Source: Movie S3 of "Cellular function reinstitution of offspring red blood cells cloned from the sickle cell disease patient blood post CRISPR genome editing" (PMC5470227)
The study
The authors use CRISPR/Cas9 to edit the sickle haemoglobin (HbS) gene in blood stem/progenitor cells from patients with sickle cell disease, grow red blood cells from single edited colonies in culture, and test the shape of these cells under low oxygen.

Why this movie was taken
It is a standard control for the assay. The cells are unedited red blood cells taken directly from the peripheral blood of a patient with sickle cell disease (HbS/HbS), not cells made in culture. They were mixed with an equal volume of 2% sodium metabisulfite to create hypoxia, put on a glass slide under a cover slip and sealed with nail varnish. Single panel, light microscopy; no fluorescent marker is mentioned for this assay. Recorded for 30 min at 1-min intervals; the movie holds 30 pictures, each shown for about 2 s, so many consecutive frames are repeats. No clock or scale bar is printed.

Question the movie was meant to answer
Does the shape of the patient's red blood cells change under hypoxia, and if so, in which cells, when and how?

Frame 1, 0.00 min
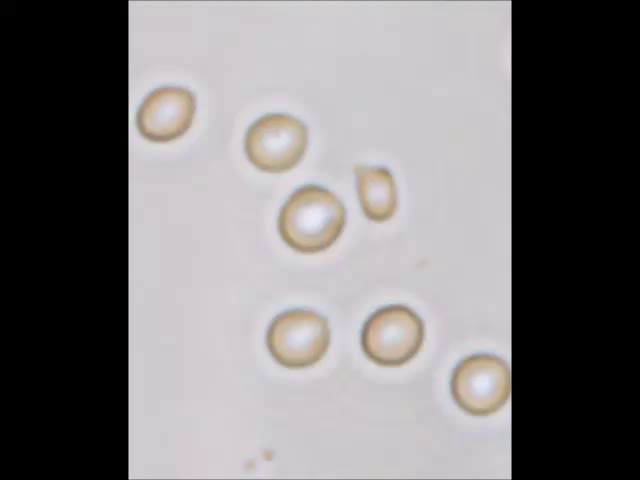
These are a sickle cell patient's red blood cells, each a flexible membrane and spectrin skeleton wrapped around a concentrated haemoglobin solution, with no nucleus. Oxygenated HbS stays dissolved, so the cell can hold a biconcave disc and deform through capillaries. From other work, once oxygen leaves, the valine that replaces glutamate in β-globin docks into a hydrophobic pocket on a neighbouring tetramer (PMC10046210), and HbS assembles into stiff fibres that can push the membrane out of shape. Nucleation comes after a delay that depends steeply on HbS concentration and is lengthened by fetal haemoglobin (PMC7334536), so cells may respond at different times. Metabisulfite is now consuming oxygen under the sealed cover slip, and the assay asks which cells sickle, when and how.

At this first time point, most cells show no sign of distorting polymer: six of the seven are smooth, round to slightly oval discs whose pale centres, where haemoglobin is thinnest, fit an intact biconcave shape. The upper disc carries a very faint speck in its pale centre, perhaps an inclusion or an adherent particle. The seventh cell is smaller and elongated, with a short point at one end. It may be a cell deformed by earlier sickling in the circulation, or one that began to respond before recording; a single frame cannot separate these.

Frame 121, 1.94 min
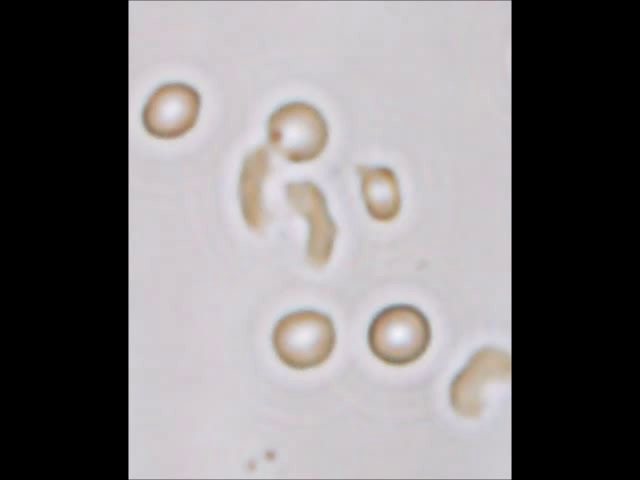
HbS polymer has probably crossed its nucleation threshold in some cells: between the views at about 1.0 and 1.9 min, the large central disc and the disc at the field edge both sickle within a single recording step. At about 1 min the central disc already tapers toward the upper disc while keeping its pale centre, perhaps a first push by fibres or only a tilt. By 1.9 min it is a bent, angular rod about a third longer than its former diameter, and the visible part of the edge cell is a thick, curved crescent. Both lose their pale centres, as expected if growing fibres stretch the membrane and abolish the biconcave shape. From other work, new fibres nucleate on existing ones, so polymer mass rises exponentially after an apparent delay (PMC7334536); the bend may reflect fibres aligned in more than one direction.

An eighth, crescent-shaped cell is present by about 1 min, touching the upper disc, and its conversion was not seen. It may have arrived already sickled, since some patient cells keep a sickled shape even when oxygenated (PMC11008125), or the original upper disc may have sickled while another disc took its place. The upper disc now has a dark spot that lies inside the pale centre at 1 min and nearer the rim, darker, at 1.9 min. If this is the speck seen at the start, the cell has probably rolled. The four remaining discs and the small pointed cell keep their general form, perhaps because lower HbS concentration or more fetal haemoglobin lengthens their delay.

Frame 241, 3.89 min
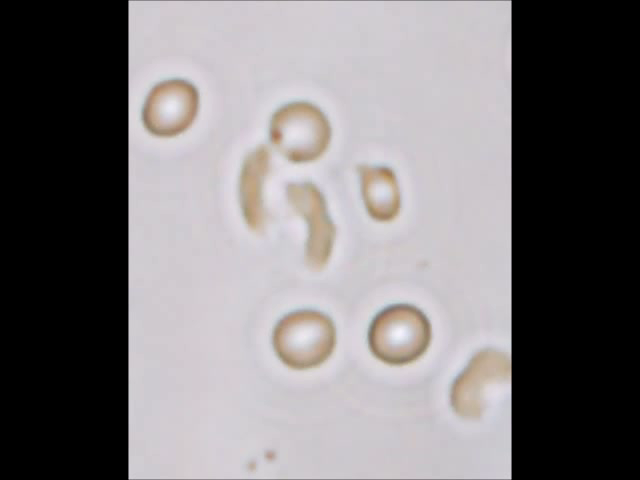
No further cell sickles over these two minutes, so the burst of conversion has paused. The central rod and the edge crescent keep nearly the same bends and blunt ends they had at 1.94 min, and the crescent that appeared by 1 min is just as stable. This suggests that most shape change happens in the rapid phase. Afterwards a stiff HbS fibre network probably holds the membrane in place, although any slower gain of polymer inside would not be visible here.

The four discs keep smooth outlines and pale centres, and the small pointed cell keeps its tip. They share the same sealed fluid as the sickled cells, so their delay more likely reflects cell-to-cell differences such as HbS concentration or fetal haemoglobin, though uneven local deoxygenation is not excluded. Their intact shape does not prove they are polymer-free, since a few fibres could form without bending the membrane. The upper and outer-left discs shift slightly, which fits passive drift or tilting rather than sickling. The upper disc's dark spot settles against the rim and darkens, as an inclusion or adherent particle coming into focus might, while the membrane beside it is not pushed out.

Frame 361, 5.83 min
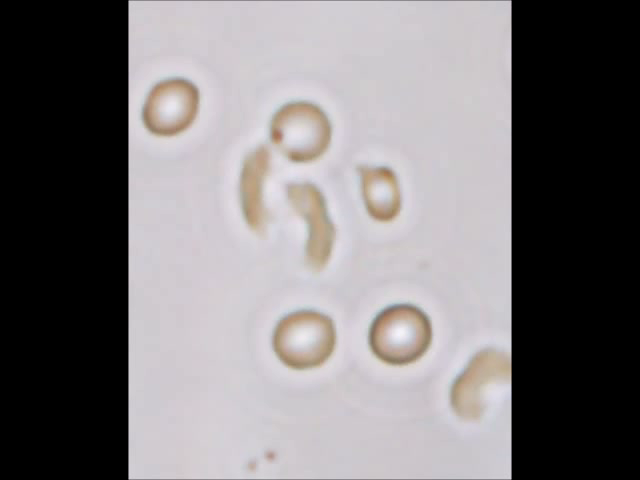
The population stays split: no disc sickles and no sickled cell recovers its disc shape between 3.9 and 5.8 min. The bent central rod, the crescent beside it and the cell at the field edge all keep their form. From other work, sickled cells return to their normal shape even faster than they sickle once oxygen returns (PMC11008125), so this persistence fits continued hypoxia under the seal, although a lastingly deformed membrane could also hold such shapes without polymer.

The four discs keep their pale centres and smooth rims, and the small cell keeps its point. If they are now deoxygenated, their nucleation delay is already several minutes longer than that of the two cells seen converting, which would fit modestly lower HbS concentration or more fetal haemoglobin, given how steeply the delay depends on both. The upper disc's dark spot holds its place and darkens only slightly, without any distortion spreading from it. This gives no clear sign of a growing polymer domain; an inclusion or adherent particle is possible.

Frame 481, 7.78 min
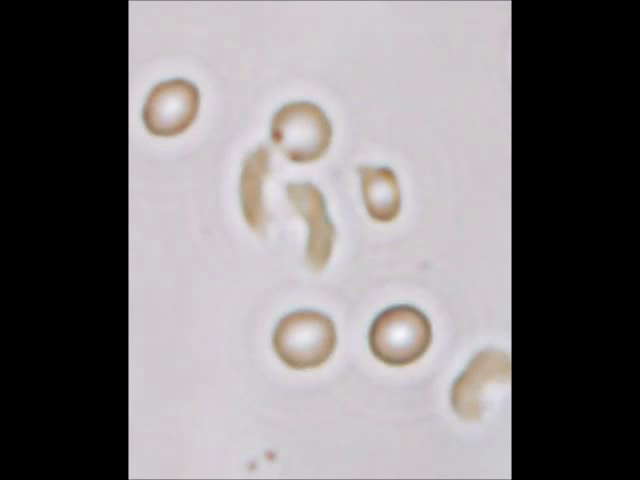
The population stays in the same split state: no cell sickles and no sickled cell relaxes between 5.8 and 7.8 min. The quiet period since the two visible conversions is now nearly six minutes. If all these cells shared the same chance of nucleating HbS fibres, one might expect further conversions scattered through this time. A pair converting together and then none fits better with cells differing in their thresholds, although so few cells make this weak evidence.

The four discs keep their pale centres and rounded rims, so any polymer inside them has not grown enough to deform the membrane. The small pointed cell keeps its tip and pale centre without lengthening, which makes it less likely that we caught it early in a fast sickling response; a shape fixed before recording is more plausible. The rod and both crescents hold their outlines, consistent with a jammed fibre network that no longer remodels the cell.

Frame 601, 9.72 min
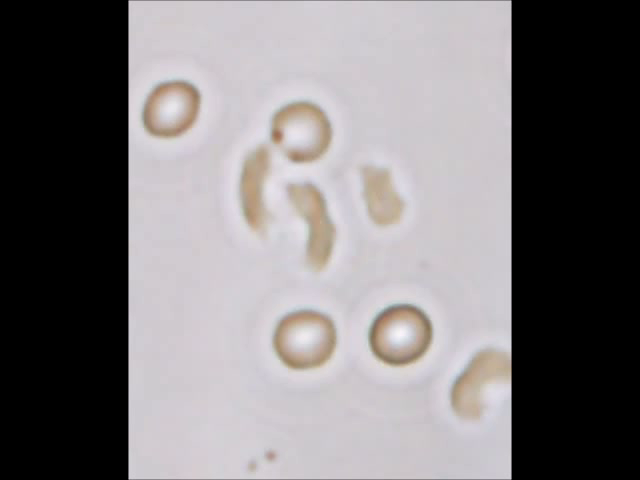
The small pointed cell has now sickled, making it the third conversion seen in this movie. It keeps its pale centre and smooth rim in the view at 7.8 min, then at 8.75 min, one recording step later, is a flat, angular body with a new corner bulging from its side, and this form barely changes afterwards. HbS polymer probably grew explosively after a long delay, nearly seven minutes later than in the first two cells. Uniform haemoglobin absorption replaces the pale centre, as in the other sickled cells, so the cell has not simply emptied by lysis.

The blocky outline, rather than a crescent, may reflect fibres pushing in several directions. Its original tip survives, so the older deformity probably did persist from before recording, without a large polymer load. This late response weakens my earlier reading of the quiet period: the delays are spread out, from differing cell composition, chance nucleation or both. The four discs remain unsickled, and the earlier sickled cells stay fixed.

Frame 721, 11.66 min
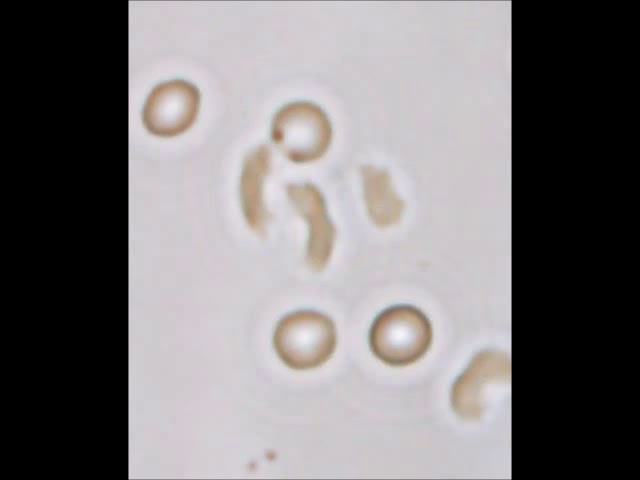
No cell sickles or recovers its disc shape between 9.7 and 11.7 min, so the field stays at four sickled cells and four discs. The newly sickled small cell keeps its corners, side bulge and uniform haemoglobin absorption. It therefore settled as quickly as the first two converters, which suggests that the late cell waited longer to nucleate HbS polymer but, once started, changed shape just as abruptly. Its fibre network has probably jammed against the membrane.

The four discs keep their pale centres and rounded rims. Since a cell sickled after a long wait nearby, their present shape does not show that they are resistant: they may have longer delays, through more fetal haemoglobin or lower HbS concentration, or simply not have nucleated yet.

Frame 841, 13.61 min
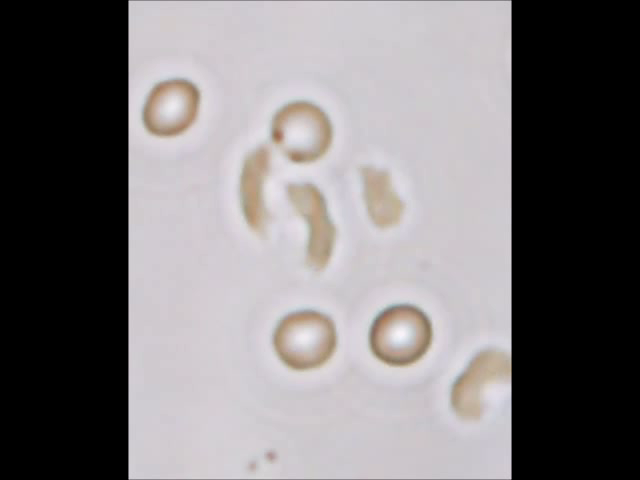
The cells stay in the same state from 11.7 to 13.6 min: no disc sickles, and none of the four sickled cells relaxes. The small cell that converted late has now held its angular form for about five minutes, which supports a polymer network that stays locked in place while hypoxia persists, though a stiffened membrane could contribute.

The upper disc has lain against the neighbouring crescent for more than twelve minutes, yet it keeps its pale centre and a round rim, apart from a pale, slightly flattened stretch where the two cells meet. This fits each red cell having to nucleate its own HbS fibres, because the two membranes keep polymer in one cell from seeding its neighbour. The other three discs also keep their pale centres, so none has built enough polymer to distort its membrane. Longer delays remain the likely reason, but the movie cannot show whether fetal haemoglobin, lower HbS concentration or chance is responsible.

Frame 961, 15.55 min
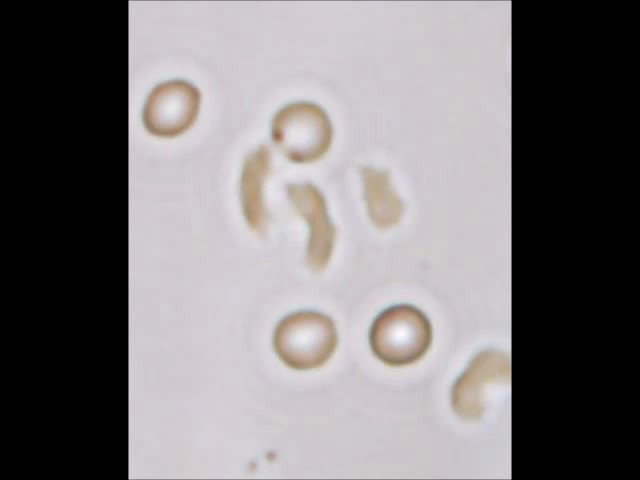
No cell sickles or recovers its disc shape between 13.6 and 15.6 min, so the field still holds four sickled cells and four discs. Nearly seven minutes have passed since the small cell converted, about as long as the quiet gap before it. That gap ended in an abrupt conversion, so the present calm does not show that the remaining discs have passed their window for nucleating HbS fibres.

The outer-left disc is slightly oval with a blunt corner, but neither feature sharpens and its pale centre persists, so there is no sign of fibres progressively pushing out its membrane. The upper disc carries a second, fainter dark patch on its lower rim besides the known spot. Both stay put without distorting the cell, which fits inclusions or adherent particles better than expanding polymer. The sickled cells keep their bends and corners, consistent with continued hypoxia and a locked fibre network.

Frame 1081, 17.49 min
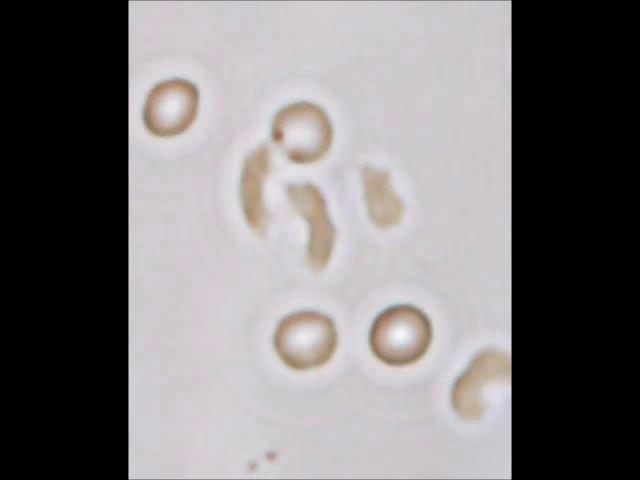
No cell sickles or recovers between 15.6 and 17.5 min, so the field still holds four sickled cells and four discs. Almost nine minutes have passed since the small cell converted, longer than the quiet gap before it. This fits the remaining discs having longer nucleation delays, though with four cells chance is still possible.

No disc measurably narrows, gains a corner or loses its pale centre: the outlines vary by only about 1% of the radius between recording steps. A few HbS fibres pushing on a membrane, slight tilting and membrane fluctuation could not be separated at that scale. The outer-left disc's oval form and the blunt corners of the lower disc farther from the edge crescent date from early in the recording, so neither marks a new response. The sickled cells keep their forms, as expected for a locked fibre network under continued hypoxia.

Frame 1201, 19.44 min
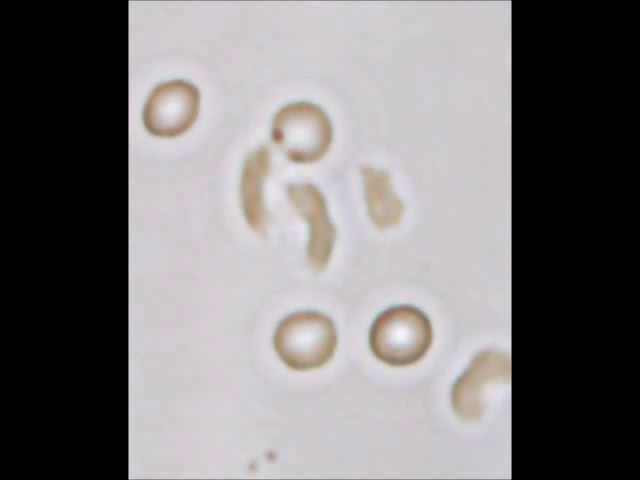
No cell sickles or recovers between 17.5 and 19.4 min, so the four sickled cells and four discs persist, nearly eleven minutes after the last conversion. The two discs with blunt corners, the outer-left one and the lower one farther from the edge crescent, neither sharpen nor lose their pale centres. In cultured sickle red cells treated with metabisulfite, sickling was typically complete within a few seconds of the first shape change (PMC3832362). Discs that hold their form over two minutes have therefore probably not entered the explosive phase of HbS fibre growth.

A small polymer load too sparse to bend the membrane would not be visible here, so holding their shape does not show that these cells are free of fibres. The other two discs stay round, and the sickled cells hold their bends and corners, giving no sign that oxygen has returned to melt their fibres.

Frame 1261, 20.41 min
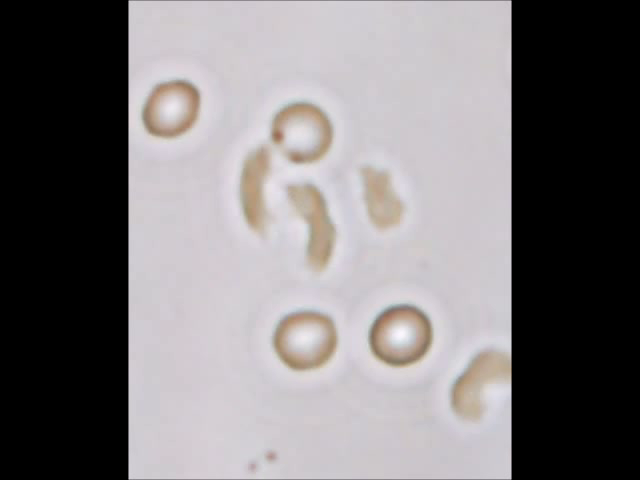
No red cell sickles or recovers between 19.4 and 20.4 min, so the four sickled cells and four discs remain. The interval is only about one recording step, but each conversion seen earlier was completed within such a step. The unchanged discs therefore indicate that none entered the explosive phase of HbS fibre growth.

The slightly angular lower disc keeps the same blunt corners and pale centre, and the outer-left disc draws out no further. Because the lower disc already had faint corners in the first minutes, passing membrane flicker is an unlikely explanation for its form. A fixed tilt, contact with the glass or a small, stalled fibre load could each still hold that shape, and the movie cannot tell them apart. The bent and angular cells keep their outlines, consistent with fibre networks that remain locked under continued hypoxia.

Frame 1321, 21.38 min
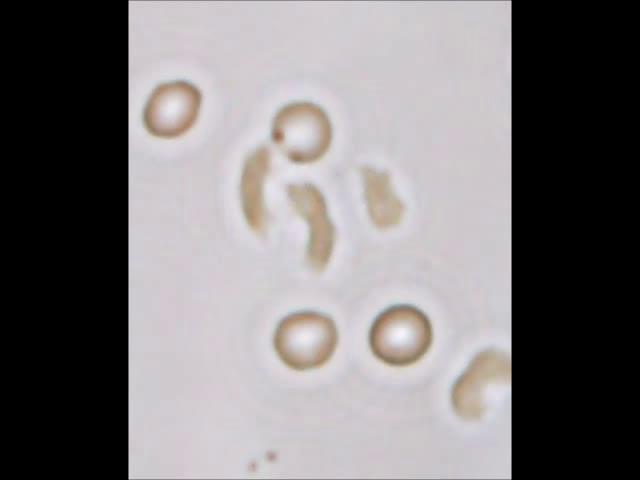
No red cell sickles or recovers between 20.4 and 21.4 min, so the field still holds four sickled cells and four discs, more than twelve minutes after the small cell converted. The outer-left disc's blunt corner stands out by at most 2% of the radius more than one step ago, close to the scatter between steps, and the angular lower disc is unchanged. Both keep broad pale centres, so their haemoglobin is still distributed much as in a biconcave cell.

If the outer-left disc is drawing out at all, a few HbS fibres may be pushing on its membrane without the explosive secondary nucleation seen in the converters. Low HbS concentration or fetal haemoglobin could hold growth down in this way. A gradual tilt or local adhesion to the glass remains just as possible. The other two discs stay round, and the sickled cells keep their outlines, giving no sign of fibre melting.

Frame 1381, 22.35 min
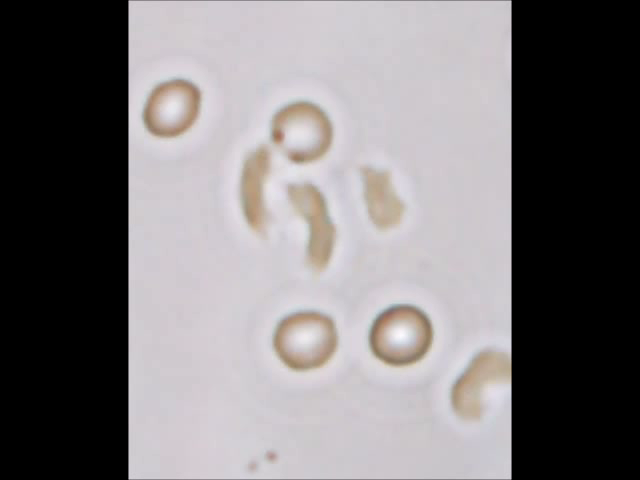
No red cell sickles or recovers between 21.4 and 22.4 min, so the field still holds four sickled cells and four discs, more than thirteen minutes after the last conversion. The outer-left disc keeps its blunt corner and broad pale centre without measurable sharpening or softening. A fibre bundle growing freely under hypoxia should push such a corner outward, so a steady corner fits a fixed tilt, adhesion to the glass or at most a stalled fibre load.

The lower disc with the flattened rim keeps its blunt corners and pale centre, so whatever holds that shape is not progressing. The sickled cells keep their bends and corners, so nothing suggests that oxygen has returned to the preparation.

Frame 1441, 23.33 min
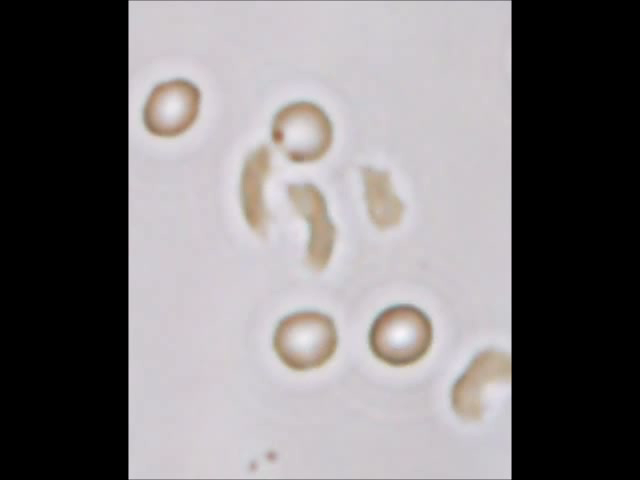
No red cell sickles or recovers between 22.4 and 23.3 min, so the four sickled cells and four discs remain, more than fourteen minutes after the small cell converted. The outer-left disc's outline and pale centre do not change beyond the scatter of about 1% of its radius between steps. If a few HbS fibres are present, they are not displacing the membrane by a detectable amount over this minute.

The lower disc with the flattened rim still keeps its blunt corners without advancing, and the other two discs stay round. The sickled cells hold their bends and corners, consistent with fibre networks that remain locked under continued hypoxia.

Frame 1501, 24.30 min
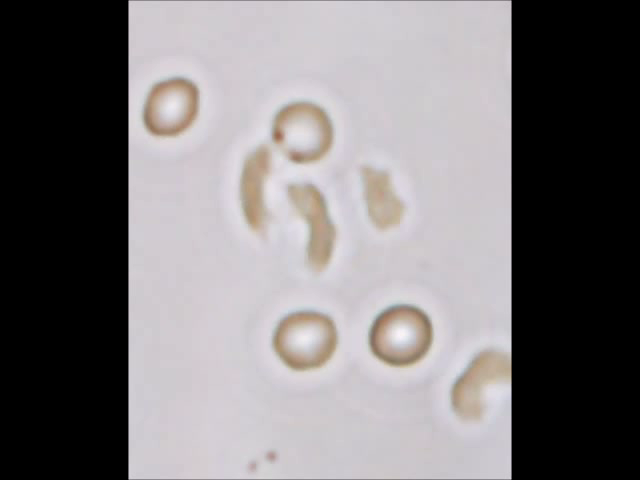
No red cell sickles or recovers between 23.3 and 24.3 min, so the four sickled cells and four discs remain, more than fifteen minutes after the small cell converted. The outer-left disc keeps its width, blunt corner and broad pale centre within the measuring scatter. It is therefore not collapsing into an elongated sickle form, although a fibre load too small to move the membrane cannot be excluded.

In the upper disc, both the main spot and the fainter patch on the lower rim hold their places. The surrounding membrane is not pushed out as it would be by a growing HbS fibre domain, which suits small inclusions or adherent particles fixed to the cell. The flattened lower disc does not clearly advance, and the sickled cells stay locked in shape.

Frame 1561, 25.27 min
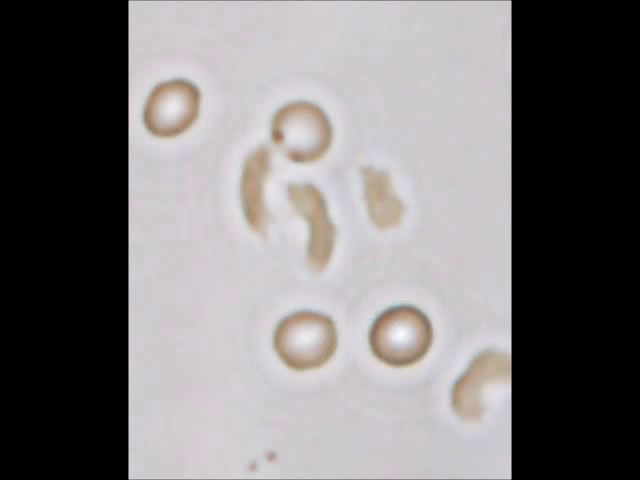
No red cell sickles or recovers between 24.3 and 25.3 min, so the four sickled cells and four discs remain, more than sixteen minutes after the small cell converted. The outer-left disc's blunt corner is no more marked than a minute earlier, and its broad pale centre persists. HbS fibres pressing locally on the membrane there would have to be few or stalled, and a tilt or adhesion of a still flexible cell explains the corner equally well.

In the upper disc, the spot and the patch on the lower rim look slightly paler, a change small enough to come from focus. The rim around them stays round, giving no sign of an expanding polymer domain. The other discs and the sickled cells hold their shapes, consistent with fibre networks that remain locked under continued hypoxia.

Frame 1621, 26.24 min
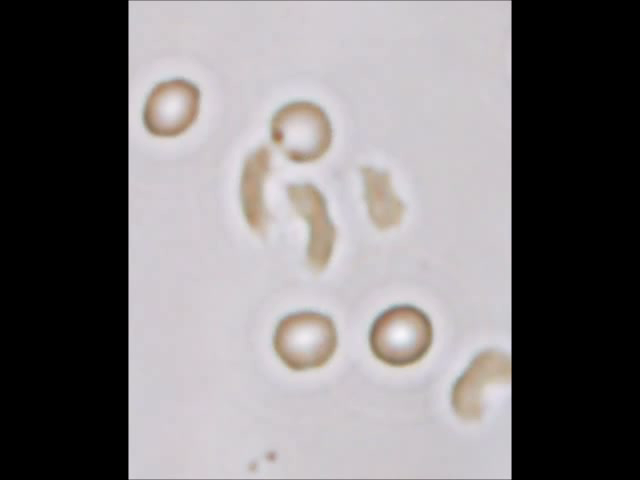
No red cell sickles or recovers between 25.3 and 26.2 min, so the four sickled cells and four discs remain, more than seventeen minutes after the small cell converted. The lower disc with the flattened rim may bulge by about 1% of its radius at its lower edge, which is no larger than the usual scatter between steps. A few HbS fibres pressing there could angle the membrane that little, but so could a small tilt, and one recording step cannot separate these. The cell keeps its pale centre and shows nothing like the abrupt loss that marked the converters.

The outer-left disc keeps its blunt corner, and the other two discs stay round. The sickled cells hold their bends and corners, so there is still no sign of fibre melting.

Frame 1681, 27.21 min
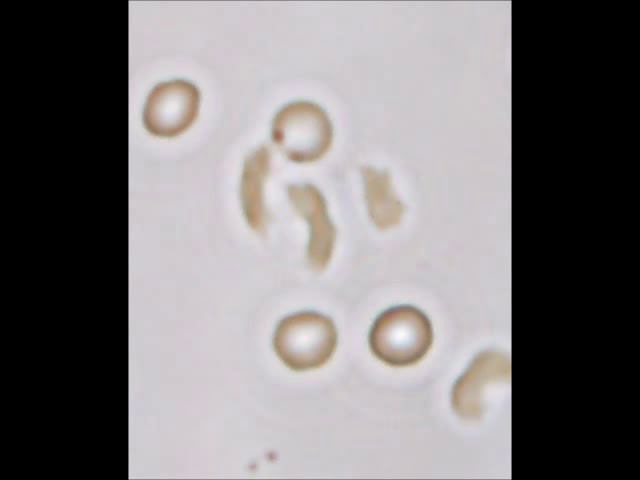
No red cell sickles or recovers between 26.2 and 27.2 min, so the four sickled cells and four discs remain, more than eighteen minutes after the small cell converted. The lower disc with the flattened rim keeps its outline and broad pale centre, neither rounding up nor gaining corners. Continued fibre growth under hypoxia should push its membrane further, so it still shows no sign of entering the fast phase of sickling.

The outer-left disc keeps its blunt corner without drawing out further, and the other two discs stay round. The rim around the upper disc's spot and patch is not pushed out, so this gives no sign of a growing polymer domain. The sickled cells keep their bends and corners, consistent with locked fibre networks.

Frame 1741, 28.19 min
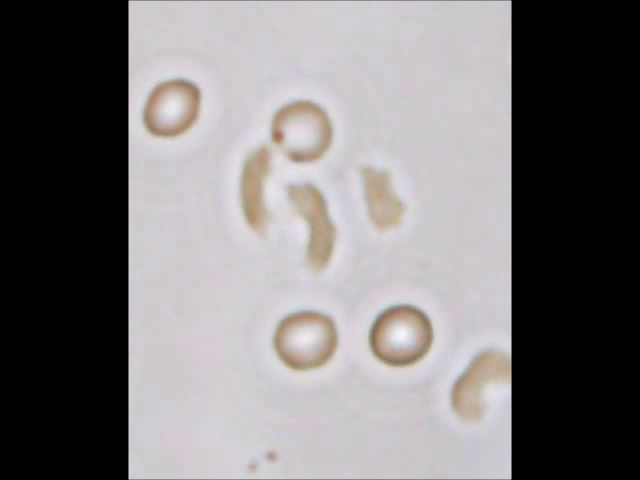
No red cell sickles or recovers between 27.2 and 28.2 min, so the four sickled cells and four discs remain, more than nineteen minutes after the small cell converted. All four discs keep broad pale centres, and any differences at the outer-left disc's blunt corner and the flattened lower disc's rim are within the scatter between recording steps. They give no evidence that HbS fibres are building up.

Of the seven cells present at the start, three have been seen to sickle, all within the first nine minutes. If hypoxia has held, the remaining discs have very long delays, or so little polymer that their membranes are not deformed. Higher fetal haemoglobin or lower HbS concentration would explain either, but nothing here measures them, nor the oxygen left around each cell. In cultured sickle red cells under metabisulfite, only about half sickled in 30 min (PMC3832362), so a mixed field is not unusual. The sickled cells keep their bends and corners, so there is still no sign of fibre melting.

